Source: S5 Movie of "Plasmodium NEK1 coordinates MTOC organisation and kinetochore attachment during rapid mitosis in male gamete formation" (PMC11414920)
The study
The authors tag NEK1, follow it in living parasites through several life-cycle stages, and deplete it to test what it does when male gametocytes form gametes. In this process the genome is replicated from 1N to 8N, with three rapid rounds of spindle formation and chromosome segregation inside a nucleus whose envelope stays closed, all within about 8 min of activation.

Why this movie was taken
It is one of a set comparing NEK1 with markers of different parts of the dividing male cell. The parasite comes from a cross of two tagged lines and carries NEK1-GFP (green) and ARK2-mCherry (red); ARK2 is an aurora kinase associated with the spindle. DNA is stained with Hoechst (blue). No drug or knockdown is used. Live fluorescence microscopy, 63x oil objective, single merged panel, 5 frames about 5 s apart, within 1 to 2 min after activation. Signals can fade through bleaching. No clock or scale bar is seen in the frames checked.

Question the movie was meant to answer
Where is NEK1 relative to ARK2 in the activated male gametocyte, and how do the two signals change over time?

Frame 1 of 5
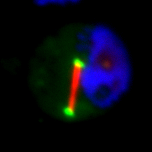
This is a *P. berghei* male gametocyte soon after activation, when it must rapidly replicate its genome and segregate it three times before making eight flagellated gametes. From other work, the division is organised by a two-part microtubule-organising centre (MTOC) spanning the intact nuclear envelope: an inner pole nucleates the spindle, while outer basal bodies template axonemes in the cytoplasm (PMC8789139). ARK2, an aurora kinase, marks the spindle. The movie asks whether NEK1 shares that territory or acts elsewhere, and whether the two kinases move together.

The cell has already built one bipolar array, so it is probably in its first mitotic round. ARK2 fills a straight, continuous rod that is broader and stronger in the half nearer the DNA, and NEK1 is concentrated in a compact focus at each end, with only faint signal through the cytoplasm. The two overlap just where the rod meets each focus, which suggests that NEK1 sits at the poles, probably the MTOCs, while ARK2 occupies the spindle between them. Both foci are slightly elongated across the spindle and similar in size, so neither pole stands out as more advanced. The rod runs beside the main Hoechst mass. Closed division predicts an intranuclear spindle, and the envelope is known to loop out well beyond the stained DNA (PMC12092005), but no envelope marker here confirms that.

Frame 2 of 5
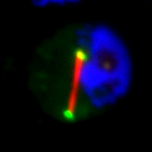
The spindle is lengthening, carrying its two NEK1-marked poles apart. Pole separation grows by a little over a fifth in about 5 s while the cell outline barely changes, and most of the movement comes from the pole beside the DNA; the other, already near the cell edge, shifts little. The rod stays straight and unbroken, so it is probably pushing outward through microtubule sliding and growth, although neither is resolved here.

NEK1 stays with the moving ends and does not spread along the rod, strengthening its assignment to the poles. ARK2 still spans the spindle and remains stronger in the DNA-side half, as at the start, but a shallow dip is now clear just past the middle, with the signal rising again toward the far pole. This may be ARK2 beginning to leave the midzone; uniform bleaching or a tilted rod would not readily dim the middle and spare both ends. ARK2 also overlaps more of NEK1 at the DNA-side pole, although a pole moving this fast could be displaced between channels if they are captured in turn. The DNA-side focus keeps its size without splitting, and the Hoechst mass has not visibly divided.

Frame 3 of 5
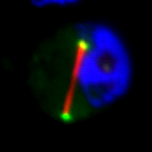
The spindle keeps extending without slowing: pole separation grows by about another fifth to a quarter in roughly 5 s. The DNA-side pole again travels most, while the other edges closer to the cell boundary. The rod stays straight, as expected if sliding and growing microtubules are pushing the poles apart.

The ARK2 dip just past the middle of the rod has deepened to about half the level of the far half, and the signal stays stronger toward both ends, especially in the DNA-side half. The loss is in the middle, so ARK2 is probably separating into two half-spindle populations, perhaps as midzone microtubules thin out or ARK2 travels poleward with kinetochores, which are unlabelled here.

NEK1 remains confined to the two poles and moves with them, overlapping ARK2 more at the DNA-side pole. That focus still has not split, and the DNA remains one mass, so spindle elongation is running ahead of any visible division of the bulk DNA.

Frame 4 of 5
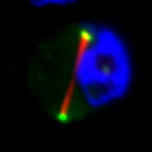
The spindle is still elongating at much the same speed, and its two halves are becoming distinct. Pole separation grows by about a seventh in 5 s, a smaller fraction of a longer spindle but a similar absolute gain. The DNA-side pole again makes most of the advance, now approaching the cell boundary, while the opposite pole shifts slightly along the edge it has already reached.

ARK2 now tapers from each pole to a dim but unbroken middle, at little more than a quarter of the level in the far half. This strengthens the two-half-spindle reading: the bridge is probably down to fewer overlapping microtubules. The rod is still nearly straight, so it shows no clear sign of buckling as its leading pole nears the cell edge.

NEK1 stays on both poles. At the DNA-side pole it lies across the spindle axis and extends to either side of the ARK2-rich end, but it has lain this way from the start and is only slightly longer than it was then. It therefore gives little evidence of pole duplication, and no separate foci are resolved. The bulk DNA remains undivided.

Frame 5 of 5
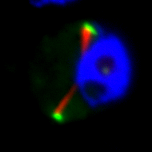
The ARK2-marked spindle has resolved into two separate half-spindles, as expected at the end of segregation; from other work, an ARK2 bridge collapses into two points in the first minutes after activation (PMC10499817). The poles move apart by about another tenth, a slightly smaller gain than before, perhaps because both now lie against the cell edge. ARK2 forms a short, broad wedge at the DNA-side pole and a slimmer one opposite. The two no longer share an axis: they are angled by nearly 30 degrees, both pointing toward the DNA edge, and between them ARK2 drops to the level of the faint haze over the DNA. The midzone has probably disassembled or lost ARK2, although a thin remnant bowed out of focus cannot be excluded.

NEK1 stays at both poles. At the DNA-side pole it lengthens and thins into a plate reaching past the ARK2 wedge, with less overlap than before; the opposite focus barely changes. This could be the MTOC starting to duplicate for the next round, with NEK1 lying outward of ARK2, but a rotating pole would look similar and daughter foci remain unresolved.

The bulk DNA stays in one mass, consistent with spindle separation without immediate nuclear division. A thin Hoechst strand lies beside the NEK1 plate, though whether it is DNA pulled by that pole cannot be told.

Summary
Male gametocytes segregate repeatedly replicated genomes inside a closed nucleus, so each round depends on building, elongating and dismantling a spindle quickly. This cell starts with a complete bipolar spindle, probably from the first round. ARK2 fills the rod, most strongly in its DNA-side half, and NEK1 caps both poles. From 0 to about 15 s the spindle elongates at a nearly steady pace, and pole separation almost doubles by about 20 s, when the gain has slowed. The pole beside the DNA does most of the moving; the other stays near the cell edge. ARK2 shows a clear dip past the middle from about 5 s, which deepens steadily, and by about 20 s it forms two half-spindles, each tapering from a NEK1-marked pole. Both tapers point toward the same stretch of the DNA edge, but ARK2 between them is no stronger than the haze over the DNA; only an out-of-focus remnant could have been missed. NEK1 never spreads along the spindle and finally lengthens into a plate at the DNA-side pole. The bulk DNA does not divide. Spindle assembly and resolved pole duplication are not seen.

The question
NEK1 sits at both spindle poles, and ARK2 occupies the spindle between them (all frames). Their overlap is limited to the pole ends. As the spindle elongates, NEK1 travels with the poles, while ARK2 changes from a continuous rod (frame 1) to a rod with a deepening dip past its middle (frames 2–4), then two polar wedges (frame 5). NEK1 finally lies outward of ARK2 as a lengthened plate. The movie answers relative location clearly and change over time partly: it covers one cell for about 20 s. It cannot show that NEK1 is at the MTOC, because no MTOC marker is present; in the companion movie with the basal-body marker kinesin-8B, NEK1 foci lie beside that marker and separate with it.

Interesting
1. The poles move unequally: the DNA-side pole travels about three times as far as the other. The opposite pole may be anchored or blocked at the cell edge. Cell drift does not explain this, since the outline stays in place and a spot within the DNA shifts slightly the other way, though a tilted spindle could contribute. Test: 3D tracking with envelope and basal-body markers, then laser-cutting the spindle.

2. NEK1 becomes plate-like at the DNA-side pole as the ARK2 bridge disappears, perhaps because MTOC duplication is timed to the end of segregation. The focus is already elongated in frame 1 and ends only about a fifth longer, so confidence is moderate for lengthening and low for duplication; the plate could also be rotating. In a companion NEK1 movie, an elongated focus does precede splitting in two. Test: super-resolution imaging with inner-MTOC and basal-body markers.

3. ARK2 overlaps NEK1 more at the fast-moving pole in frames 2–4, then less in frame 5, when that pole has reached the cell edge. ARK2 may briefly load there, but if the channels were captured one after the other, a moving pole would give the same shift; a drifting spot in the DNA shows a small offset between channels too. Confidence is low. Test: simultaneous two-channel imaging, with a kinetochore marker in parallel lines.

